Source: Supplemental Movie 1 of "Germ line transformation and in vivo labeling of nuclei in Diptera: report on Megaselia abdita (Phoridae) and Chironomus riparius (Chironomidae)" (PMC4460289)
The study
The authors set up piggyBac-based germ line transformation in two non-drosophilid flies, the scuttle fly M. abdita and the midge C. riparius, and use it to make a fluorescent nuclear reporter line in M. abdita.

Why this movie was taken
To see how the reporter performs in a living embryo. A transgenic M. abdita embryo carrying His2Av-mCherry (a histone fusion meant to label all nuclei) is filmed on a multi-view light-sheet microscope (MuVi-SPIM) from late blastoderm into early gastrulation. Single grayscale panel, mCherry signal; the paper notes that the yolk also fluoresces. The view looks like a lengthwise, probably mid-sagittal, section; anterior is probably left, as in the matching figure. The file's own caption does not state the view or orientation. The printed clock runs from 00:00 to 01:04, read here as hours:minutes, so about 1 min per distinct frame. No scale is given.

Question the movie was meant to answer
Can nuclei be followed with this reporter, and how do their positions and shapes, and the form of the embryo, change over this period?

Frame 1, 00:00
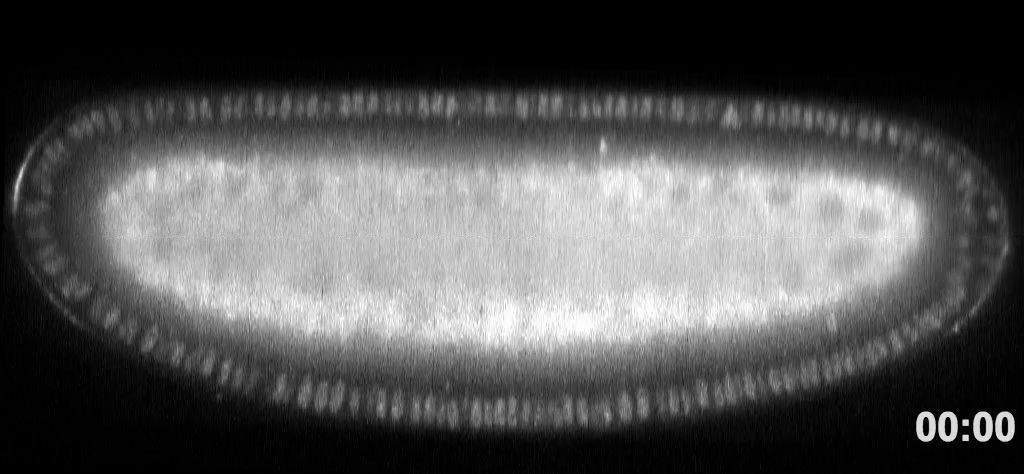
This Megaselia embryo is at late blastoderm, with a single sheet of nuclei surrounding a central yolk mass. In flies generally, early nuclei divide without cytokinesis, move to the cortex and stop dividing; membrane then grows inward between them to make an epithelium. Actomyosin contraction and cell rearrangement later fold and extend that sheet in gastrulation. His2Av-mCherry is built into chromatin, so it should report nuclear position, shape and mitosis, but membranes and myosin are unlabelled and cellularization can only be inferred.

Here the reporter resolves most cortical nuclei individually. They are elongated perpendicular to the surface and closely packed, as expected of interphase nuclei in a cellularizing blastoderm, and I see no clear mitotic figures. The layer is continuous, with no furrow or fold, so gastrulation has not visibly begun. Between nuclei and yolk lies a broad, dimmer zone, probably yolk-poor cytoplasm that the growing cells will take in. The yolk's brightness is largely autofluorescence, which could hide yolk nuclei; one isolated spot at its margin may be such a nucleus. Rounder nuclei at the presumed posterior pole may include pole cells, the germline precursors. The flatter side is probably dorsal, by analogy with Drosophila.

The test is whether nuclei stay traceable as the sheet starts to move.

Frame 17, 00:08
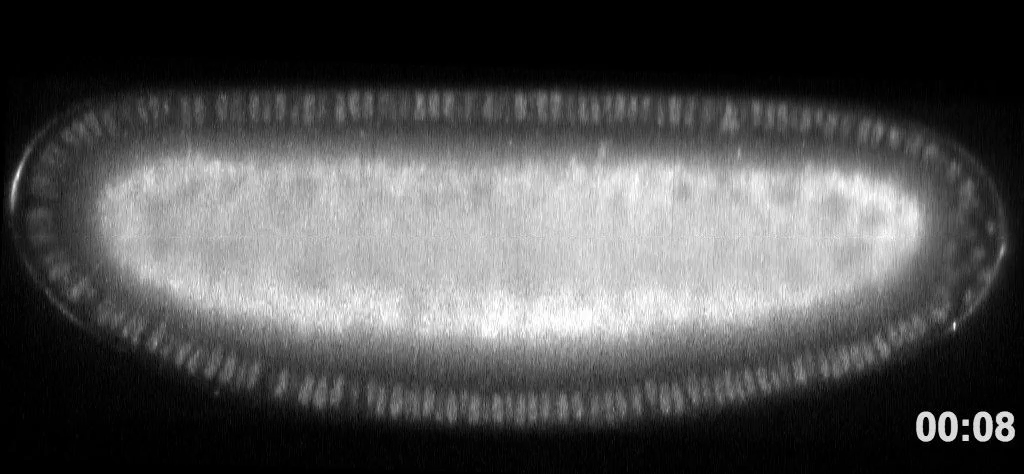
The blastoderm is still in interphase and holding its form: over these eight minutes the embryo makes no furrow or fold, and its nuclei stay in one continuous cortical sheet with no condensed or paired mitotic chromatin. On the flatter, presumed dorsal side, nuclei look slightly longer along the apical-basal axis, and a recognisable wedge-shaped cluster keeps its place among its neighbours, so His2Av-mCherry does allow tracking while the tissue is quiet. In Drosophila, microtubules help elongate nuclei during cellularization as membranes advance between them; the same may be happening here, though the length change is near the resolution limit.

The posterior pole is less still. Round nuclei lying between the sheet and the envelope, probably pole cells, drift ventrally by about 1.4% of embryo length, and the sheet beside them shifts less in the same direction. A slow cortical or cytoplasmic flow could carry both.

The yolk and clear zone barely change, so ingrowing membrane cannot be gauged from them. The isolated spot at the yolk margin dims by about half but keeps its place, so it remains a candidate yolk nucleus.

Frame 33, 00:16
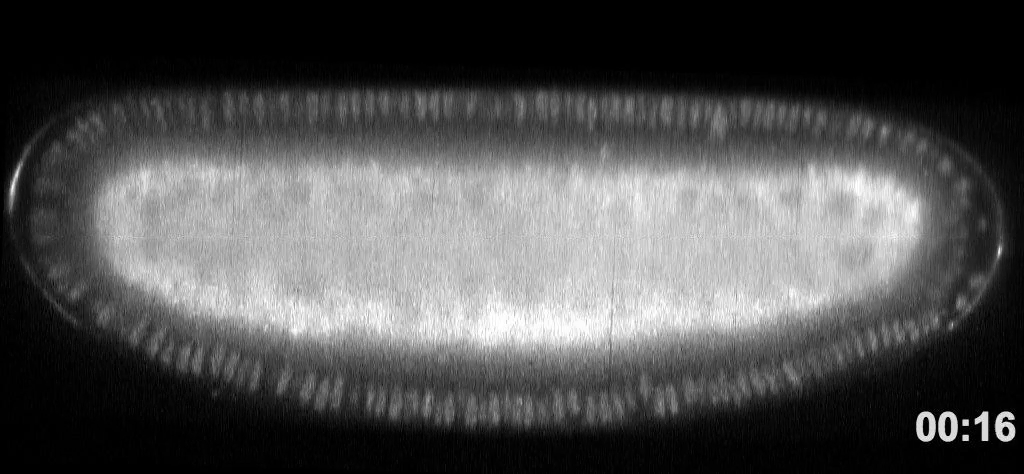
The embryo is leaving the blastoderm stage, and its first inward movement starts on the presumed ventral side near the posterior. From about 00:14 nuclei there withdraw from the envelope, by about 1% of embryo length at 00:16, while the ventral row nearer the head still follows the surface. A few mid-ventral nuclei also sit out of line. In Megaselia, uneven ventral cells and a slight dorsal shift of pole cells mark the end of this stage (PMC3883658). Here the presumed pole cells end their ventral drift and turn back dorsally from about 00:12.

The dorsal sheet is moving too. The wedge-shaped cluster, about 70% of the way from head to tail, creeps toward the head by about 1% of embryo length, and nuclei near the head end edge backward by about half as much, while those in between barely move. Drift of the whole embryo cannot produce opposite movements. Early contraction or cytoplasmic flow could.

The dorsal clear zone widens slightly, most toward the posterior, fitting cytoplasm clearing of yolk beneath elongating cells. Nuclei remain interphase-like, with no clear mitosis.

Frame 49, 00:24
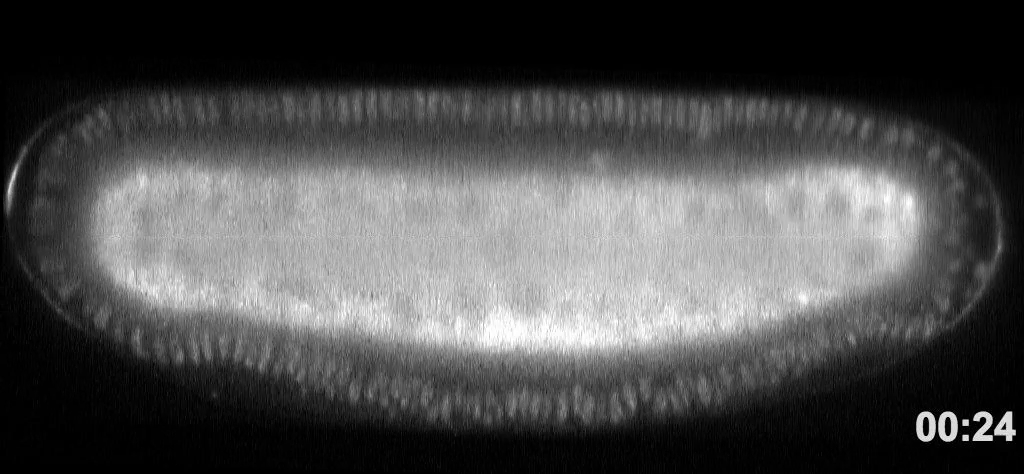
Gastrulation has now visibly begun on the presumed ventral side. The dip near the posterior deepens, and from about 00:18 a second one forms toward the head; by 00:24 nuclei in each have withdrawn from their starting level by about 2% of embryo length. The mid-ventral region still bulges outward, though its nuclei become staggered in depth. Above the anterior dip the yolk margin lifts far less than the nuclei do, so part of this displacement is probably nuclei moving toward their cells' bases, through the clear zone, rather than the whole layer folding.

In Drosophila, apical myosin constricts ventral mesoderm cells, their nuclei move basally and the sheet folds inward; a similar furrow, seen here along its length, is the likeliest cause. Buckling under lengthwise compression is also possible, since a single section cannot show furrow walls.

The dorsal sheet keeps converging from both ends: the wedge-shaped cluster creeps forward about another 1% of embryo length and nuclei near the head move backward about 1.5%, so pull from the posterior alone would not explain it. The presumed pole cells shift dorsally by about 2%. Nuclei remain interphase-like, indicating movement without visible division.

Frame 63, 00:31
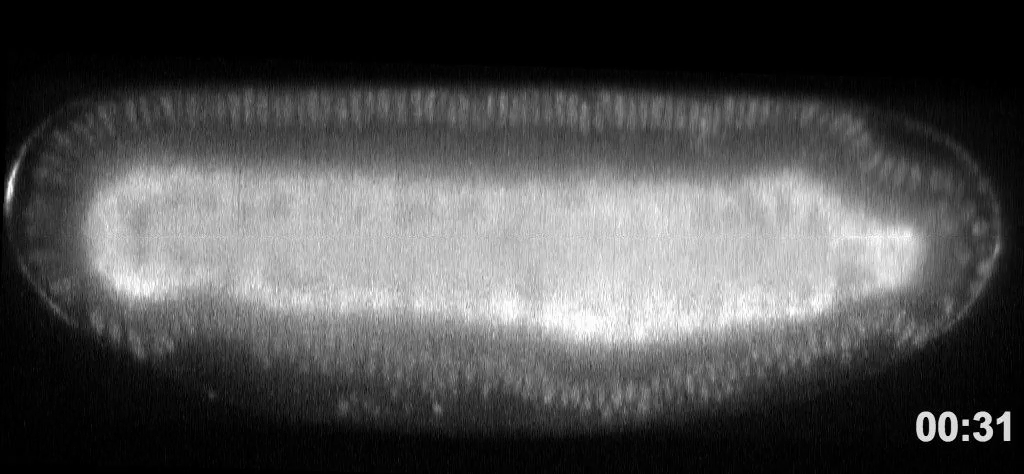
Gastrulation now spreads along the ventral side and begins at the posterior. The anterior ventral dip widens toward mid-embryo, leaving the outward bulge smaller and closer to the posterior. Sharp steps in the nuclear row bound the sunken region at both ends, as expected of a furrow with defined limits. At 00:31 a few nuclei appear near the former surface, beneath the sunken layer. They are probably lateral cells converging over internalizing mesoderm, which would favour furrowing over buckling, but this section cannot show closure.

From about 00:28 the posterior dorsal sheet also sinks, rapidly. Its nuclei remain in a row but step inward, away from the envelope, and the yolk below is squeezed into a narrow tail. In Drosophila, the posterior midgut primordium invaginates through apical constriction; a related movement is likely here, though a dorsal fold or pushing by neighbouring tissue could contribute. The wedge-shaped dorsal cluster hardly advances, so its earlier slide has paused rather than accelerating with this sinking.

The section shifts briefly at 00:25–00:27 and at 00:30, so most nuclei cannot be followed one by one across this interval.

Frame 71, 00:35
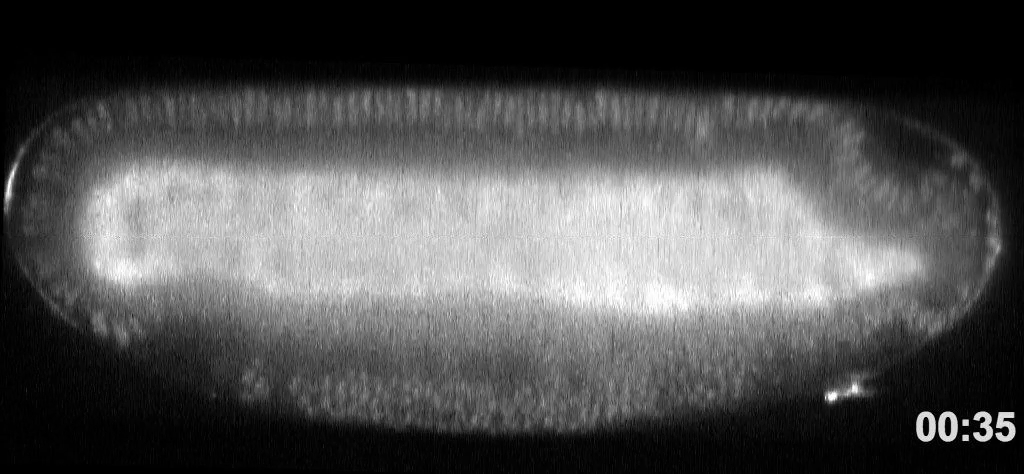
The ventral furrow is probably closing over tissue it has taken inside. The few nuclei near the ventral surface at 00:31 become a broad, closely packed layer, filling in first anterior to the bulge and then spreading mainly posteriorly until it joins the bulge's nuclei by 00:35. Beneath it a thick, hazy cell zone remains, and the yolk's ventral bulge flattens inward. That argues against the sunken sheet simply springing back and strengthens the furrow reading over buckling: lateral cells probably converge to meet at the midline, covering presumptive mesoderm. Both ends still lack surface nuclei, so closure is uneven along the length. The midline seam itself cannot be seen.

The posterior dorsal sheet keeps sinking, its nuclei turning into a steep slope as the yolk tail narrows to a point. Round nuclei just under the envelope, probably pole cells, now sweep dorsally around the pole by about 5% of embryo length, toward the opening pocket. In Megaselia the cell plate carrying pole cells tilts dorsally and becomes the posterior pocket (PMC3883658), which fits. The wedge-shaped dorsal cluster stays put, so the pocket deepens before visible forward germband movement on the dorsal side.

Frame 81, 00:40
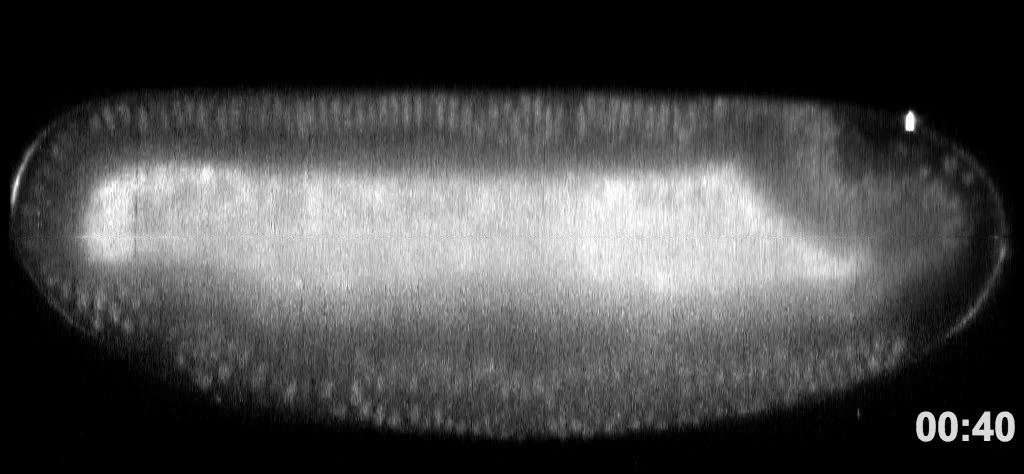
The posterior of the embryo is now on the move, probably as germband extension begins. The dorsal flank of the posterior pocket steepens and shifts toward the head, and the yolk's shoulder and tail retreat with it. From 00:37 the sheet nuclei on the ventral side of the pole peel off the envelope and move inward and dorsally, while the presumed pole cells reach the dorsal side and enter the pocket's mouth, so pole tissue and germline are probably being carried in together. In Megaselia, headward movement of this pocket marks the start of rapid germband extension (PMC3883658).

The wedge-shaped dorsal cluster ends its pause and edges forward by about 1% of embryo length; nuclei near the head slide backward about as far, so the dorsal sheet shortens from both ends.

Ventrally, the surface layer advances toward the posterior in a fast step around 00:37, then more slowly. Intercalation lengthening the germband could cause this, but lateral cells closing over the furrow would look similar here.

The anterior ventral gap stays open through 00:39. It looks narrower at 00:40, but the section shifts at that moment, so this does not show closure. I see no clear mitotic figures.

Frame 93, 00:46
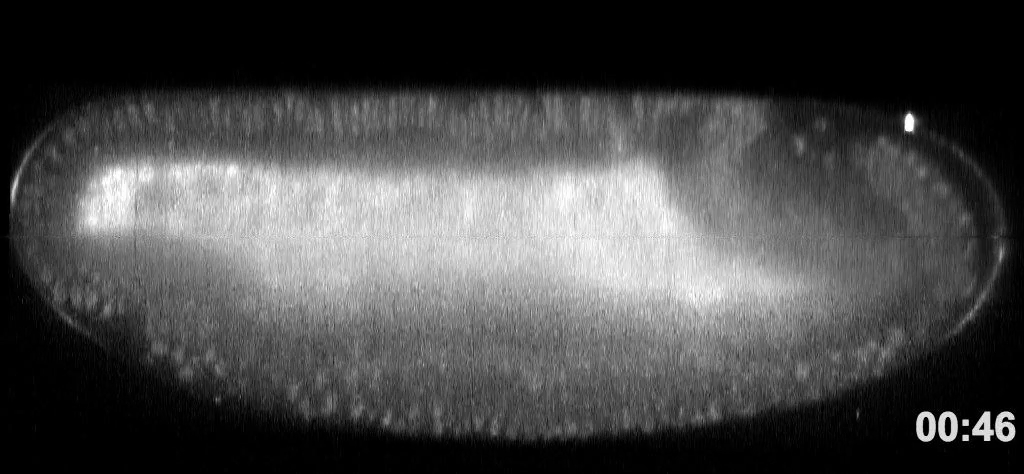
Germband extension is now the best reading: the posterior tissue is travelling around the pole and along the dorsal side. From 00:42 a new layer of nuclei fills the gap at the pole from the ventral side, and by 00:46 it curves onto the dorsal side behind the pocket. Lateral cells closing the furrow would not easily give this progression. The pocket's front flank and the yolk shoulder advance steadily toward the head, by about 9% of embryo length in six minutes.

The presumed pole cells inside the pocket move forward too, fastest before 00:42. Intercalation in the germband probably pushes from behind, though myosin-driven invagination could also pull.

The dorsal sheet is compressed from both ends. The wedge-shaped cluster, now a narrow streak above the yolk shoulder, is carried forward about 6–7%, while nuclei near the head slide backward 2–3%; tissue about 40% of the way from the head stays still. Between them nuclei crowd, and shallow notches open in the dorsal surface, probably the sheet starting to wrinkle. In Drosophila, head and trunk flows converge in this way (PMC12527943).

The anterior ventral gap sharpens into a notch and the yolk's underside lifts, so tissue is probably still internalizing there.

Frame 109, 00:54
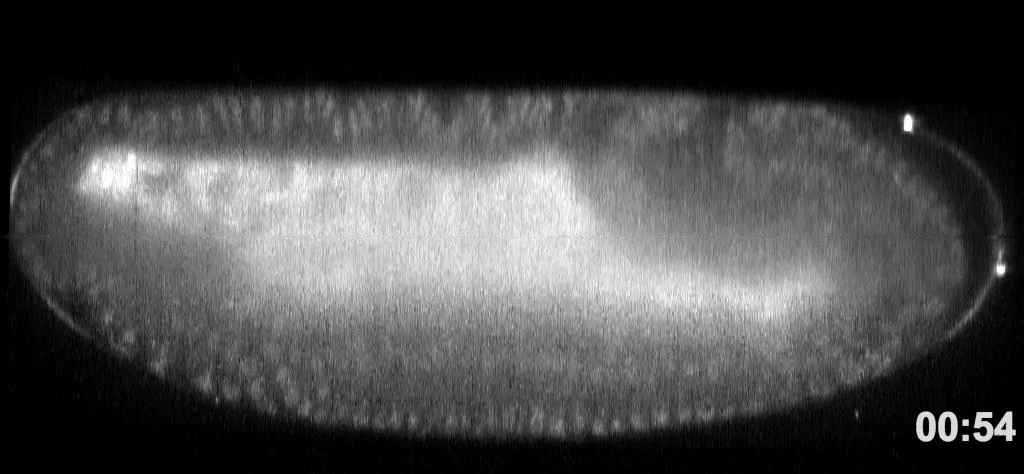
Germband extension continues, and the posterior lip of the pocket is now catching up with its front wall. The lip curls over the dorsal side and advances by about 12–13% of embryo length in eight minutes; the front wall and yolk shoulder advance only about 7–9%. The pocket's mouth therefore narrows to less than half, and the presumed pole cells are lost from view by about 00:52, probably enclosed or out of plane. Pull from invagination alone would not easily make the rear outrun the front, so push from the extending germband gains support, though intercalation itself is not resolved.

As the shoulder retreats, the yolk tail stops retreating and lengthens slightly toward the posterior, blunt and upturned by 00:54. The pocket probably displaces yolk beneath itself.

The dorsal sheet keeps shortening from both ends, as nuclei near the head slide backward another 3% or so. The surface notches deepen into spaced folds with tilted nuclei between them. Compression would do this, though the one nearest the head could be part of a cephalic furrow, which Megaselia makes (PMC12527943).

The anterior ventral notch shrinks toward the head tip from about 00:50 while the yolk above thins to a wedge. Tissue has probably been covered there, perhaps including anterior midgut precursors.

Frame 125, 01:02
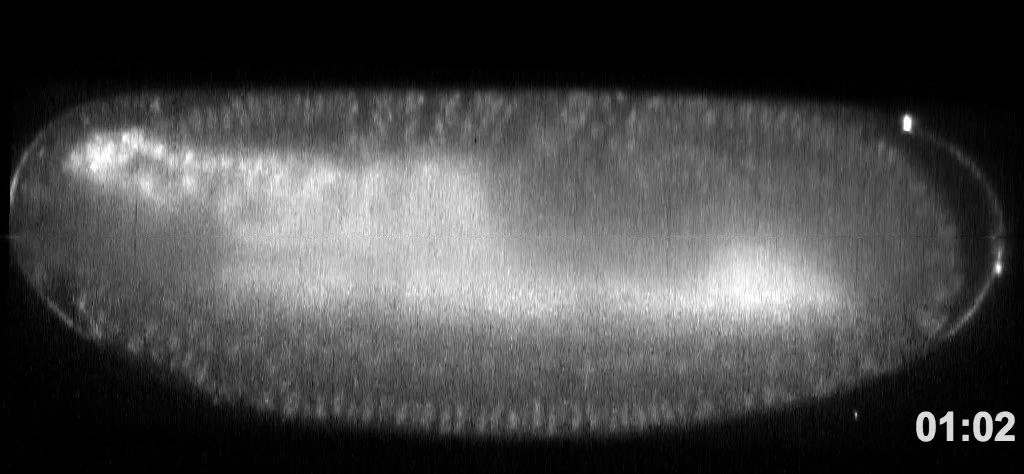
Germband extension continues at a steady pace, and the posterior pocket shuts to a narrow cleft by about 01:00 as its lip comes up against the front wall. The front wall drives the yolk shoulder another 10% of embryo length toward the head, and the dorsal nuclei of the following lip advance by roughly as much, so the two now travel together.

From about 00:56 the posterior yolk tail swells into a dorsal mound, joined to the anterior mass by a thin strip under the pocket. Yolk is probably squeezed backward through that strip, extending the earlier displacement reading, though yolk entering from the sides of the section would look the same.

Nuclei near the head keep sliding backward, by about 3%, so the dorsal sheet ahead of the pocket is still squeezed from both sides. Its nuclei are tilted and staggered around persistent surface folds, progressively nearer the head, while more anterior ones stay columnar. In Megaselia, the dorsal blastoderm includes future serosa; no thin, spreading layer is visible yet. Mid-ventral nuclei form a longer, more regular row, consistent with a re-established ectodermal sheet. I see no clear mitoses.

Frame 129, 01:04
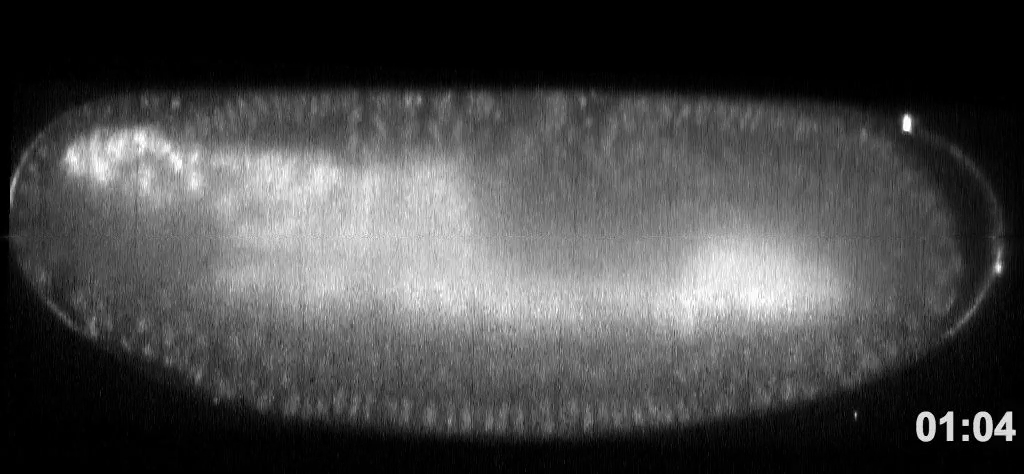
Germband extension is still under way as the movie ends, at much the same pace: the pocket's front wall pushes the yolk shoulder about another 2% of embryo length toward the head in two minutes. Behind it, the nuclei of the following tissue form a longer and more even dorsal row, so the germband probably stays a coherent epithelium as it advances.

The posterior yolk mound broadens on its head-facing side while its rear edge holds, and the strip joining it to the anterior yolk dims. Yolk is probably refilling space beneath and behind the moving pocket, but whether it comes through the strip or from the sides remains open.

Dorsal nuclei ahead of the pocket stay crowded and tilted around shallow folds, with no spreading serosa and no clear mitoses. His2Av-mCherry thus reports sheet movement and nuclear shape well at the surface and let one distinctive dorsal cluster be followed for about 50 minutes, but shifts of the section break the identity of most nuclei, and internalized nuclei are largely lost against scatter and yolk fluorescence.

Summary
A blastoderm epithelium surrounding yolk folds and rearranges into a gastrula. Until about 00:14 its cortical nuclei stay in one elongated, interphase-like layer, though presumed pole cells drift ventrally and then turn back dorsally. The ventral sheet sinks first near the posterior, from about 00:14, and toward the head from 00:18. By 00:35 a new surface layer covers much of the sunken zone, so a ventral furrow is probably internalizing mesoderm; the anterior end is mostly covered later, after about 00:50. From 00:28 the posterior dorsal sheet sinks into a pocket, probably the posterior midgut primordium, and presumed pole cells sweep around the pole into it by 00:40. Tissue then travels around the pole onto the dorsal side, best read as germband extension, and the pocket's mouth narrows to a cleft by about 01:00. Between 00:35 and 01:04 the yolk shoulder ahead of the pocket retreats by about a third of embryo length. The dorsal sheet ahead is squeezed from both ends, as nuclei near the head slide backward by nearly a tenth of embryo length, and it wrinkles into shallow folds. Yolk collects behind and beneath the pocket. In Drosophila, myosin-driven constriction and cell intercalation power such movements. Neither was labelled here, so those causes are inferred.

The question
The movie answers it partly. His2Av-mCherry shows surface nuclei one by one at 00:00–00:24, and a distinctive dorsal cluster can be followed to about 00:50. Nuclei begin as elongated, aligned columns. Ventral nuclei become staggered by 00:24 and crowded by 00:35, and dorsal nuclei ahead of the pocket are tilted by 00:54–01:04. The embryo's form changes clearly: ventral dips at 00:24, a posterior pocket at 00:35, and dorsal tissue advance at 00:54 and 01:04. Internalized nuclei are largely lost to scatter and yolk fluorescence, the section shifts at 00:25–00:27, 00:30 and 00:40, and no clear mitosis tests the marker through division. Full lineages cannot be followed here.

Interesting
The dorsal sheet converges from both ends twice: by about 2% of embryo length at each end before 00:24, ahead of the pocket, and far more during germband extension, around a still point about 40% of the way from the head. I am confident of the movement and unsure of its early cause, which could be contraction or cytoplasmic flow. Later, head and trunk flows may be colliding, as in Drosophila, where the cephalic furrow absorbs them (PMC12527943); only shallow folds show in this section. Imaging myosin and membranes together, or cutting the dorsal cortex by laser and measuring recoil, would test it.

The ventral sheet sinks toward both ends while the middle still bulges (00:24), posterior first, and the anterior end is covered last. Furrowing may be timed differently along the axis, or the section may cross the furrow unevenly. I am confident of the pattern in this plane only. Cross-sections from the full multi-view volume, and more embryos, would decide.

Yolk swells into a posterior mound while the pocket moves away (00:54–01:04). The pocket may squeeze yolk backward, or yolk may enter from the sides. I am confident of the swelling but not its route. Tracking yolk granules in three dimensions, with pocket advance blocked as a comparison, would separate these.

